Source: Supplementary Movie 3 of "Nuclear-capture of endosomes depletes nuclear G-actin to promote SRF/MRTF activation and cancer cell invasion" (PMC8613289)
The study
The authors ask how receptors taken up from the surface of cancer cells might communicate with the nucleus, using H1299 cells (a human lung cancer line), the growth factor HGF and the receptor tyrosine kinase EphA2.

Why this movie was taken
Sequence analysis predicted a nuclear localisation signal in the cytoplasmic part of EphA2, the kind of sequence recognised by importins, which work in nuclear import. A live H1299 cell expresses EphA2-GFP (green, the receptor) and mCherry-importin-β1 (red, an import receptor). A companion movie uses importin-α5 instead. Single panel, two-colour fluorescence time-lapse, 30 frames. The word "nucleus" is printed on the dark central area, with a dotted line beside it; white arrowheads were added by the authors. There is no DNA stain, clock or scale bar in the frames seen. The frame interval is not stated (the paper's stills from it are 10 s apart), nor is it stated whether HGF was added here.

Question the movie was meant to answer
How do the green and red structures behave relative to each other and to the nucleus over time?

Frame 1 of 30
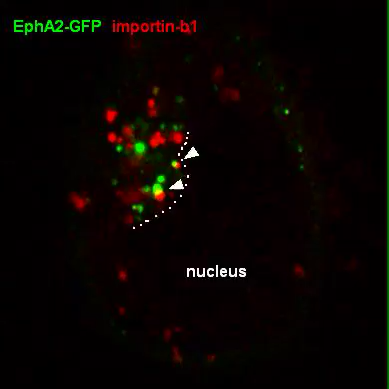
This lung cancer cell carries EphA2, a receptor tyrosine kinase that normally spans the plasma membrane, is internalised in vesicles and is then sorted in endosomes for recycling or degradation. Importin-β1 usually works as a soluble carrier: paired with importin-α, it binds cargo bearing a nuclear localisation signal, takes it through nuclear pores and releases it when it meets RanGTP. Because EphA2's cytoplasmic tail faces the cytosol even on an endosome, a signal there could in principle recruit importins to the vesicle surface. The movie tests whether the two travel together, and whether they approach the nucleus.

At the start, EphA2 is concentrated in round puncta, probably endosomes, clustered in a bay beside the nucleus. A very faint EphA2 band outlines the cell, probably surface receptor, and the small far-side spots lie on it. Importin-β1 is also punctate and shares the bay, but most of its spots lack EphA2. At the two arrowheads, near the dotted nuclear border, the proteins touch and partly overlap, as if occupying adjoining domains or neighbouring vesicles; one frame cannot show binding. The nucleus lacks detectable EphA2 and holds only a faint diffuse importin-β1 signal, with no clear rim, although purified importin-β binds nuclear pores enough to form one (PMC4375889). Such bright importin-β1 puncta are unusual, and could be vesicle-bound protein, overexpression aggregates or acid-resistant mCherry in lysosomes.

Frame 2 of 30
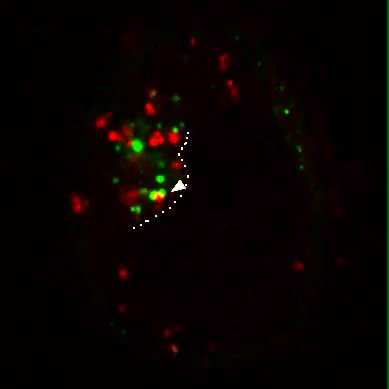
The two marked contacts diverge, so EphA2 and importin-β1 sit together stably at one site and only briefly at the other. At the lower arrowhead, EphA2 now lies on both sides of the importin-β1 spot and overlaps it more broadly. A second EphA2 vesicle may have docked there, or the existing one may have turned or changed shape. At the upper site, EphA2 is gone and a dimmer importin-β1 spot remains at the nuclear border. The receptor vesicle probably moved away or left focus; a faint EphA2 spot deeper in the bay could be it, but one step cannot link them. No EphA2 appears inside the nucleus, so this loss is not evidence of import.

Several importin-β1 puncta shift or change shape, whereas the EphA2 spots along the far side barely move and may be tethered or at the cell surface. Persistence at the lower site makes a chance crossing less likely, but crowded vesicles could still linger together without binding.

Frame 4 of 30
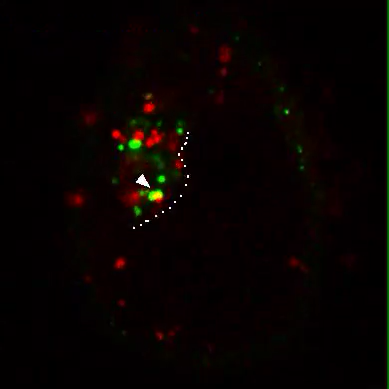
EphA2 and importin-β1 stay together at the lower contact for two more frames, and their overlap becomes more compact. The EphA2 lobes draw in around the importin-β1 spot, leaving only a small EphA2-free part facing the nucleus. This fits a rotating pair of docked vesicles or one endosome with both proteins on its surface. Free importin-β1 puncta elsewhere shift or fade over the same interval, so the pair's persistence favours a physical link or shared tether, though not necessarily binding through the nuclear localisation signal. The pair itself makes no clear advance toward the nucleus.

A second contact forms higher in the bay, where the large EphA2 endosome becomes oval and an importin-β1 punctum now presses against it with a narrow overlap. That could be docking or simple crowding. Below the stable pair, two EphA2 spots become one elongated spot, either by fusing or by lining up in depth. Neither protein builds up in the nucleus.

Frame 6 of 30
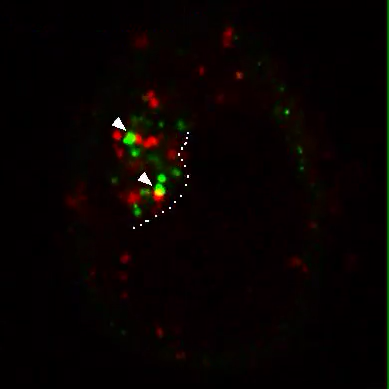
The EphA2 and importin-β1 structures stay attached at the lower contact while they turn around each other, which favours two docked vesicles, or separate domains of one endosome, over uniform mixing on one membrane. From side by side with broad overlap, the pair swings until EphA2 is stacked above importin-β1, and the overlap narrows to a band between them. Part of the earlier overlap was therefore probably one structure lying over the other. The importin-β1 end points toward the lower nuclear border, but the pair comes no nearer to it.

The upper contact also lasts: the large EphA2 endosome shifts slightly and its importin-β1 neighbour goes from above it to its nuclear side, still touching. This makes docking more plausible, although crowding remains possible. The small EphA2 vesicle beside this endosome moves up against it and remains visible as a side lobe, so the two touch without clearly fusing. Beneath the endosome, a faint EphA2 streak at frame 5 gives way to a distinct spot at frame 6, as if a vesicle or tubule left along that path, though a vesicle rising into focus would look similar. Importin-β1 puncta elsewhere move independently, and the nucleus gains neither protein.

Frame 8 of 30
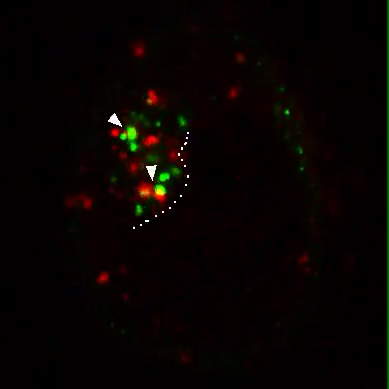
A second importin-β1 structure becomes associated with EphA2 beside the stable lower pair, so contact is not confined to one site. The larger importin-β1 body on the pair's cytoplasmic side moves toward it until the two nearly touch, and the faint EphA2 spot between them passes from its edge to inside its outline. That could be docking, fusion or overlap in depth. The original pair keeps its EphA2-above-importin-β1 arrangement, with broader overlap again but no clear advance toward the nucleus.

The upper contact is less settled. The importin-β1 spot first overlaps the large EphA2 endosome more, then is no longer distinct, leaving at most a weak shared signal. It may lie over the endosome, or have detached or left focus, which weakens the case for stable docking there. The small EphA2 vesicle pressed against the same endosome separates from it by frame 8, at about the brightness it had before contact. A touch-and-part encounter between two vesicles explains this more simply than budding or fusion followed by fission. Neither protein accumulates in the nucleus.

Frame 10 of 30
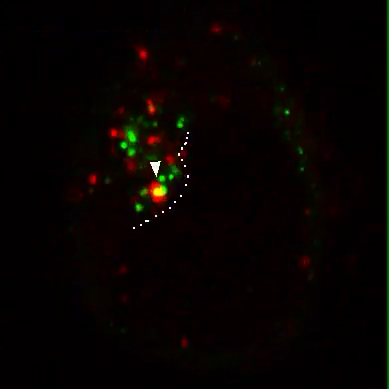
The lower EphA2 endosome gains importin-β1, as the larger importin-β1 body beside it closes the remaining gap and joins the original pair in one compact cluster. Importin-β1 now flanks EphA2 on its cytoplasmic side and below, with a broad zone of overlap and some importin-free EphA2 facing the nucleus. This could be docking or fusion of vesicles, or stacking in depth.

The faint EphA2 spot seen within that body does not travel with it. It is left behind, almost free of importin-β1, so at frame 8 it was probably overlapping rather than docked. That makes the cluster's persistence more telling, since overlap elsewhere can come apart within a frame or two.

Just above the cluster, an elongated EphA2 structure resolves into two small spots, by fission or by touching vesicles parting. At the upper site, no clear importin-β1 contact with the large endosome returns. The cluster stays outside the nucleus, which gains neither protein.

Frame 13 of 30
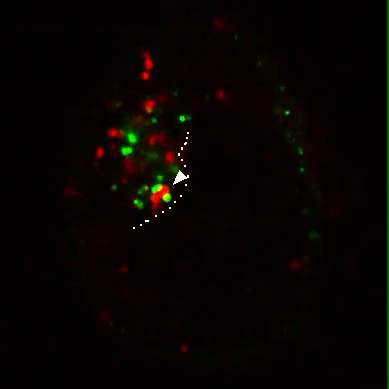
The EphA2–importin-β1 cluster opens out within one frame: importin-β1 now lies as a continuous body between two EphA2 spots, one on its cytoplasmic side and one facing the nucleus. The broad overlap at frame 10 was therefore probably partly stacking in depth. The EphA2 endosome may have divided, or a second vesicle may have docked; a small EphA2 spot just above the cluster disappears as the new one appears, so either is possible.

The nucleus-facing EphA2 then edges toward the dotted border, mostly by frame 12, and its overlap with importin-β1 shrinks to one side. This is the first clear approach, but it is short and could be rotation of the cluster. Meanwhile the cytoplasmic-side EphA2 gains overlap. Importin-β1 thus keeps both in contact, as a shared tether would.

Higher in the bay, two EphA2 vesicles draw together into one bilobed spot. Importin-β1 also forms a short chain without EphA2, so its clustering does not require the receptor. Neither protein accumulates inside the nucleus.

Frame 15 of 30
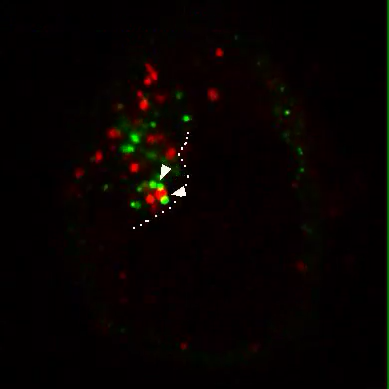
The EphA2–importin-β1 cluster loosens into smaller units, and only some of the contacts hold. The cytoplasmic-side EphA2 lobe resolves by frame 14 into two round spots, and only the one nearer the nucleus overlaps importin-β1. By frame 15 the importin-β1 body has parted as well: one piece stays between that spot and the nucleus-facing EphA2, overlapping both, while an almost EphA2-free piece lies beside it. Touching vesicles separating would explain both splits, as would endosome fission. Two contacts thus survive while neighbouring structures part, as tethering would allow, but two frames are too few to exclude crowding.

The nucleus-facing EphA2 comes no closer to the border, so the earlier approach has stalled and looks more like rotation than transport toward the nucleus.

Near the cell's upper end, an importin-β1 punctum without visible EphA2 moves steadily inward, probably along a microtubule. Importin-β1 structures can therefore travel without detectable receptor. Neither protein accumulates in the nucleus.

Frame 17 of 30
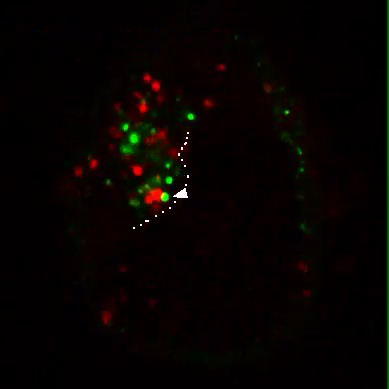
One EphA2 vesicle leaves the cluster while the other stays with importin-β1, so association near the nucleus can be reversible at one site and persistent at the next. The upper EphA2 spot, which overlapped importin-β1 at frame 15, has lost nearly all of that overlap by frame 16, and by frame 17 it is clearly separate, up the bay and slightly closer to the border. It carries no visible importin-β1, so a carrier-rich structure need not accompany this movement, though sparse or soluble importin would be missed. Persistent contact is now supported only for the nucleus-facing pair.

That pair keeps a narrow shared edge, with importin-β1 signal over about a third of its EphA2, fitting docking rather than mixing. The two importin-β1 pieces form one body again, making close apposition likelier than fission for their earlier split. Neither protein accumulates in the nucleus.

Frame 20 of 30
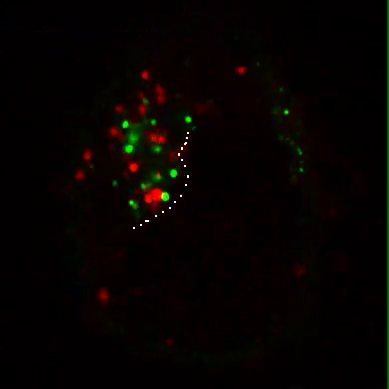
The EphA2 vesicle that left the cluster meets another EphA2 vesicle, but fusion is not established. The two touch by frame 18, and by frame 19 one round, bright spot replaces them and persists. Fusion should pool their receptor, yet the spot's EphA2 signal is about a third less than the touching pair's and close to that of the larger vesicle alone. The smaller vesicle therefore more likely left focus or slipped behind, although light loss in this single plane leaves fusion possible. The spot lies slightly nearer the nuclear border without visible importin-β1, so this approach does not depend on a detectable importin-rich partner.

The nucleus-facing pair stays docked and almost stationary. Its overlap covers about a third of the EphA2 and remains on the importin-β1 side, so the proteins keep distinct domains even in this longer-lasting contact.

Higher up, the large EphA2 endosome becomes dim and diffuse as the spot below it sharpens. Movement in depth is likely, though receptor transfer is possible. An EphA2-free importin-β1 punctum near the cell's upper end moves toward the far side, mainly between frames 18 and 19. Neither protein accumulates in the nucleus.

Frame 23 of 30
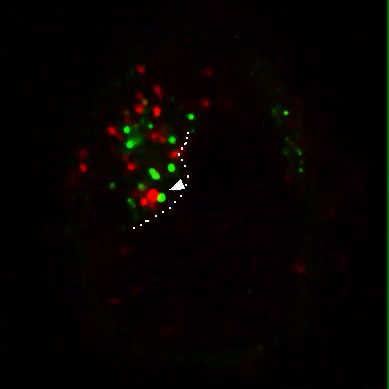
The EphA2 and importin-β1 structures in the nucleus-facing pair stay docked, while nearby EphA2 vesicles travel without visible importin-β1. The pair keeps its narrow overlap and barely moves, even as a smaller importin-β1 lobe parts from the main body and rejoins it. The contact therefore outlasts rearrangement around it, but still gives no transport toward the nucleus.

Higher in the bay, a dim EphA2 vesicle moves steadily toward the nuclear border, away from neighbouring importin-β1 puncta, and brightens sharply by frame 23. Its consistent direction suggests motor-driven transport; the brightening probably reflects movement into focus. The round EphA2 spot left by the earlier vesicle encounter remains single and drifts up slightly alongside the border. No second vesicle re-emerges from it, which fits either fusion or a partner that stays out of focus.

Above the pair, a weak spot carrying both proteins becomes bright, two-lobed EphA2 by frame 22 and loses visible importin-β1 by frame 23. Vesicles arriving or coming into focus could explain this. Neither protein accumulates in the nucleus.

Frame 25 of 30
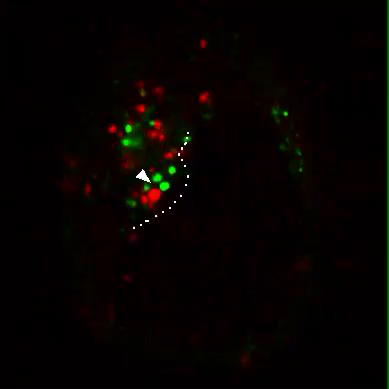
The longest EphA2–importin-β1 contact changes abruptly. The nucleus-facing pair keeps an overlap through frame 24, thinner by then, but by frame 25 that EphA2 position is empty. A larger, brighter EphA2 spot sits above the importin-β1 body, touching it at most, with no overlap. The docked vesicle may have swung around and nearly undocked. Alternatively, it left focus while one lobe of the two-lobed EphA2 structure moved down, since that structure is now one round spot. The combined EphA2 signal of these neighbours hardly changes, which favours rearrangement over loss of a vesicle. Either way, the overlap is reversible, while the importin-β1 body barely moves.

Higher up, two EphA2 vesicles move in the same direction without visible importin-β1. The lower one reaches the dotted border by frame 25; the upper one passes beyond the border's drawn end, toward the cell's upper end. Both dim, probably passing above or below the focal plane; intact endosomes are too large for nuclear pores, so this is not evidence of import. Meanwhile, an EphA2-free importin-β1 punctum travels toward the cell's upper end, away from the nucleus. Neither protein accumulates in the nucleus.

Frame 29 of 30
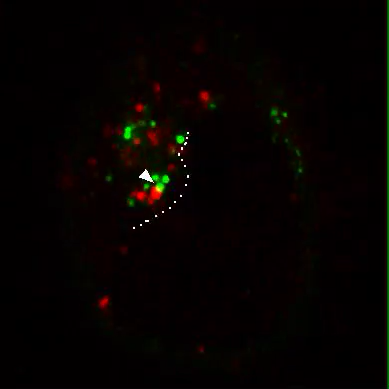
The EphA2 and importin-β1 structures re-engage in the lower cluster, so separation at this site is reversible too. From bare contact, the EphA2 vesicle regains a narrow overlap by frame 26, keeps it at frame 27, then widens it to about two fifths of its area by frame 29 as it settles over the importin-β1 body. Most of the EphA2 still lies outside the overlap, fitting repeated docking or a flexible tether, though stacking in depth could contribute. The vesicle ends slightly farther from the nuclear border.

The EphA2 vesicle that dimmed at the dotted border brightens by frame 27 and shifts back to its cytoplasmic side, supporting a focus change rather than import. The free round EphA2 vesicle in the bay also reverses, moving down toward the cluster between frames 27 and 29. Approach to the nucleus is therefore not one-way. At the cell's upper end, the other dimmed EphA2 vesicle reappears and edges toward an importin-β1 punctum without overlapping it. Higher in the bay, two EphA2 vesicles draw together until they touch, without importin-β1 between them. Neither protein accumulates in the nucleus.

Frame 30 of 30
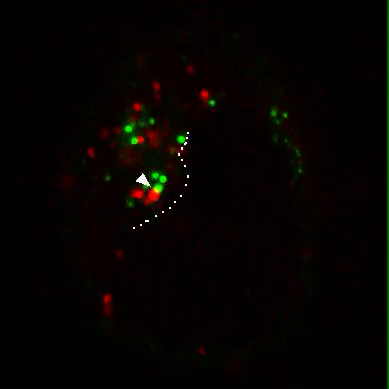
The EphA2 and importin-β1 structures in the lower pair remain docked as the movie ends, shifting together slightly away from the nuclear border. Their overlap narrows only a little and still covers about a third of the EphA2 vesicle. Their shared movement fits a flexible tether, though crowded neighbours could drift together too.

Higher up, the two touching EphA2 vesicles part within one frame, so they had not fused. The lower one moves to an importin-β1 punctum and presses against it, while the other stays without a partner. At the cell's upper end, another EphA2 vesicle brightens and comes nearly edge to edge with an importin-β1 punctum. These new contacts could be docking, but one frame cannot separate that from a chance meeting.

The EphA2 vesicle at the dotted border stays outside. Over the whole movie, EphA2 and importin-β1 structures meet repeatedly near the nucleus and sometimes stay together, yet EphA2 never becomes detectable inside and the faint nuclear importin-β1 signal does not rise. The movie supports association close to the nucleus, but shows neither direct binding nor import; sparse receptor entering the nucleus could escape detection.

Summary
EphA2 is a surface receptor that cells internalise into endosomes, leaving its tail, with the predicted localisation signal, exposed to cytosolic importins. In this cell, EphA2 vesicles and importin-β1 structures crowd a bay beside the nucleus, meeting and parting throughout. Times are frame numbers, because the interval is unstated. One of two marked contacts is lost by frame 2. The lower one persists, rotates (frames 4–6), gathers more importin-β1 (frames 8–10) and opens into an importin-β1 body flanked by EphA2 (frames 11–13). One EphA2 partner leaves by frame 17 and meets another vesicle at frame 18; their signals do not add, so fusion is unproven. The nucleus-facing partner stays docked until frame 24. Overlap is lost at frame 25, resumes by frame 26, possibly with another vesicle, and is present at frame 30. EphA2 vesicles approach the nuclear border without visible importin-β1 (frames 17–25), and some reverse. Far-side EphA2 spots lie on a faint EphA2 outline of the cell; the persistent ones barely move, suggesting surface or tethered receptor.

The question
The movie answers partly. EphA2 and importin-β1 structures meet repeatedly near the nucleus, sometimes touching or partly overlapping over many frames (1–13, 15–24, 26–30). Other contacts are brief (frames 1–2, 15–16), and many importin-β1 puncta lack EphA2. Within the bay, about 23% of the bright EphA2 area overlaps importin-β1 in frames 1–10, against 13–15% when one channel is displaced by about a vesicle's width or slightly more. In frames 17–30 it is about 9%, no more than displacement gives. Bulk overlap thus exceeds local crowding mainly early, although this test is blind to vesicles docked edge to edge. The durable cluster shows only one small, stalled approach to the nucleus (frames 11–13); clearer approaches involve EphA2 without visible importin-β1 (frames 17–25). EphA2 is never detected inside the nucleus, and the faint diffuse nuclear importin-β1 does not rise; it dims, as bleaching would cause. Direct binding, dependence on the localisation signal, import of sparse receptor and any HGF effect remain unanswered. This is one cell in apparently one focal plane, with no localisation-signal mutant.

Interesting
1. Importin-β1 is strikingly punctate, with faint nuclear signal and no clear nuclear rim, and some puncta travel without EphA2 (frames 13–15, 25). In the companion movie, importin-α5 fills the nucleus but also forms puncta in the bay beside it. They could be vesicle-bound carrier, aggregates or lysosomal mCherry. The pattern is clear, its cause uncertain. Tag endogenous importin-β1 and co-label endosomes and lysosomes.

2. The lower contact becomes mostly narrow after the early broad overlap and stays partial while the structures rotate and separate (frames 6, 15–25, 30), suggesting docking between organelles or endosomal domains rather than mixing. Confidence is moderate, because depth overlap could mimic it. Use fast volumetric super-resolution imaging or correlative electron microscopy, and compare contact lifetimes with a localisation-signal mutant and unrelated endosomal cargo.

3. EphA2 vesicles approach and sometimes linger at the nuclear border without visible importin-β1 (frames 17–30). Motors might deliver them independently, with soluble importin acting later. The movement is fairly clear, the mechanism speculative. Track them in three dimensions with a nuclear envelope marker, then inhibit dynein or depolymerise microtubules.

